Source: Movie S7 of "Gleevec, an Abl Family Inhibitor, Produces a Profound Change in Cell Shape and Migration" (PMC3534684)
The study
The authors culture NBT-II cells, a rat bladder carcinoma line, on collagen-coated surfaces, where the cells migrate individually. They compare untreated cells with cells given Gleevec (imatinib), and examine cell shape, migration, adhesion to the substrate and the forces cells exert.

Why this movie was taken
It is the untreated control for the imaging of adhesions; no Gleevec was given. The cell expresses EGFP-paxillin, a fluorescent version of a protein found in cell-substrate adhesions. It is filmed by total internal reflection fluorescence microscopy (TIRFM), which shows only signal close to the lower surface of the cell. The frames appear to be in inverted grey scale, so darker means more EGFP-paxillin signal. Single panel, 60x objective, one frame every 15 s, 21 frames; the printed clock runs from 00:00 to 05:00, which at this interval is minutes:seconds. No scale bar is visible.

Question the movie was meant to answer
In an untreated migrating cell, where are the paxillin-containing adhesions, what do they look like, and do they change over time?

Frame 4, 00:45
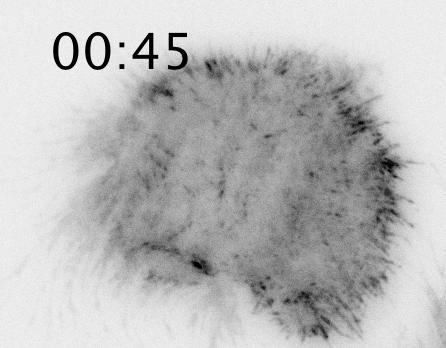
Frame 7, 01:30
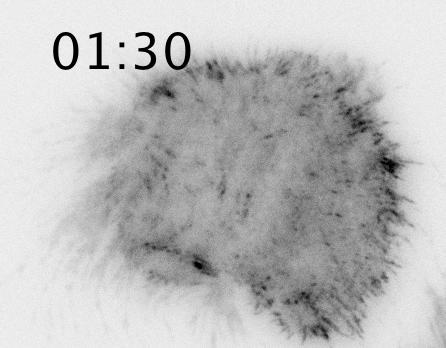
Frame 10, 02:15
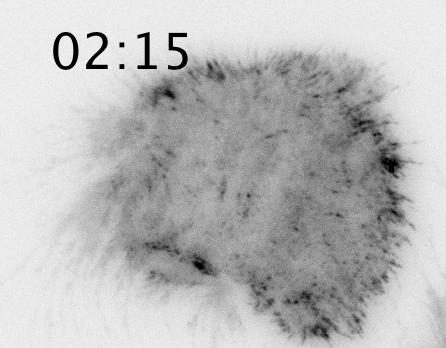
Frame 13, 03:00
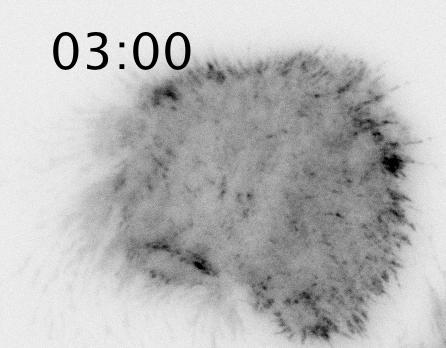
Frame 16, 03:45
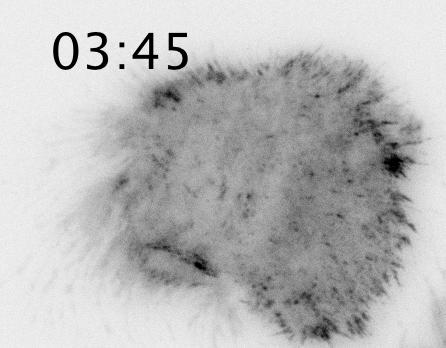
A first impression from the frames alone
One adhesion cluster condenses minutes before a one-sided lobe and then marks the lobe's lower boundary. Seen: paxillin condenses into the strongest focus on the convex margin by about 00:45-01:30. The edge beside it barely moves until a lobe grows from about 02:45, only on its upper side. The contacts just below lose signal and that margin hardly advances. Spikes in the lower part of the lobe fan out from near the cluster. Known: adhesions can restrain retrograde actin flow and recruit signalling proteins that promote Rac activity. Inference: the cluster may act as a hub and boundary, with protrusion favoured on one side and contact loss on the other. A strengthening clutch alone would not obviously explain the asymmetry or the delay. This is a single event, so chance placement is possible.

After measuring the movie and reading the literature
Cell-edge bulge forms between two adhesion clusters
In one untreated bladder cancer cell, outward growth of the edge moved from one stretch of margin to the next and filled the gap between two adhesion clusters, one fading and one strengthening; whether the strengthening cluster started or limited the bulge is untested.

This is one event in one cell, and the test that would show cause, removing the cluster, cannot be run on a film. The first reader saw a paxillin cluster condense on the convex margin, then a lobe grow only above it, and suggested a hub that favours protrusion on one side. The pictures largely hold up; the interpretation does not.

The cluster is real. Contacts present in the first frame draw together and brighten, mostly by frame 6; its centre is clipped, so the late rise is underestimated. The lobe is real: the margin about 45 pixels above moves out 43 pixels, against 12 just below the cluster. Drift, focus and bleaching are negligible.

A wider view changes the meaning. The next stretch of margin up was already protruding from the first frame. It gained 15 pixels by frame 9 and nothing net afterwards, while the lobe stretch gained 8.5 and then 29. So the lobe can be the relocation of protrusion already under way, with no delayed signal from the cluster. I first read this as a travelling wave, but a single step in timing fits as well or better at all four intensity levels, and ordering within each stretch is inconsistent. Two independent protrusions remain possible.

The lobe lies between two paxillin foci. The upper one, dimming since frame 1, fades further while the lower strengthens; contact area falls 41% above the cluster and 25% below. Loss is therefore not confined to the stalled side. Nor is the cluster a wall: its own edge moves 15-21 pixels, about 12% of margin positions show as large a step, and the margin 55-90 pixels below advances about 23 pixels.

The full pattern appeared in none of three other movies, only one of which shows paxillin. A second untreated cell, in interference reflection, shows protrusion spreading sideways over part of its front and a fixed limit on the other side, without an evident hub. In the Gleevec cell the strongest adhesions flank the front, and the paper plots such wing adhesions as long-lived. It does not describe the control event in the passages and figures opened.

Protrusion waves with strong adhesion, and antagonism between mature adhesions and branched actin, are published for keratocytes; adhesions as pinning points too. Adhesions can also mature because the edge stalls, reversing the proposed cause. TIRF may partly date touchdown. Best reading: ordinary relocation of protrusion into a gap between two adhesion arrays, with any limiting role of the cluster untested.

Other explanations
1. Two independent protrusions, the second by chance in the gap between arrays: about 22%. For: step timing at -75 and weak ordering inside each stretch, plus a third advancing stretch at +55 to +90. Against: adjacent in place and successive in time; S5 shows sideways spread.
2. Hub triggers or directs the lobe (first reader): about 8%. For: hub reaches half its rise about 9 frames before the lobe's half-maximum. Against: upstream protrusion is already under way while the hub condenses; the lobe's maximum is midway to another array. No Rac or actin reporter, so untested.
3. Lobe extended above the substrate and touched down later: about 8% as the main account, likely a contribution. For: detached faint patch, bright fringe outside the S5 edge. Against: the contour moves out progressively over about 8 frames.
4. Imaging artefact: about 2%. Against: a check.

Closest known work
Nearest: PMC3086868 (opened). Travelling waves of protrusion in keratocytes on highly adhesive substrate; mature adhesions proposed to oppose branched actin and titrate polymerisation activators from the edge. Same: protrusion moves along the edge, with strong adhesions in play. Differs: keratocytes, repeated waves; no single cluster limiting a lobe in the passages read. What is left as new: one descriptive example in an NBT-II cell of a lobe between a fading and a strengthening array.
PMC2535565 (opened): focal adhesions as pin-down points of a festooned lamellipodium/lamellum boundary. Same: adhesions as discrete anchors with the boundary bowed between them. Differs: internal flow boundary, not the side of a lobe.
PMC4167701 (opened): filopodia adhesions mature where the lamellipodium pauses. Suggests stalling may strengthen the hub. Differs: no sideways limit.
PMC6686007 (opened): adhesions at protruding edges are smaller and more dynamic; paxillin-PAK1-betaPIX. Bears on the Rac rival.
PMC3534684 (source, opened): stable wing adhesions.
PMC3305346, PMC6413885, PMC2829041: abstract openings only.

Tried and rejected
Smooth travelling wave in S7: my first reading, weakened. Overall correlation of place and time (0.72-0.81; block permutation p about 0.01, 10 blocks) is explained as well by one step. 'Strong paxillin means little later advance': rejected, rho +0.62. Exceptional step at the hub: rejected, about 12% of positions match it. Contact loss only on the stalled side: rejected. No advance below the hub: true only for about +15 to +55. S1 DIC kymograph: segmentation failed. Compact dark focus at the S5 notch: none obvious by eye; IRM cannot identify paxillin. Physical speeds not given: no scale bar in the movie.

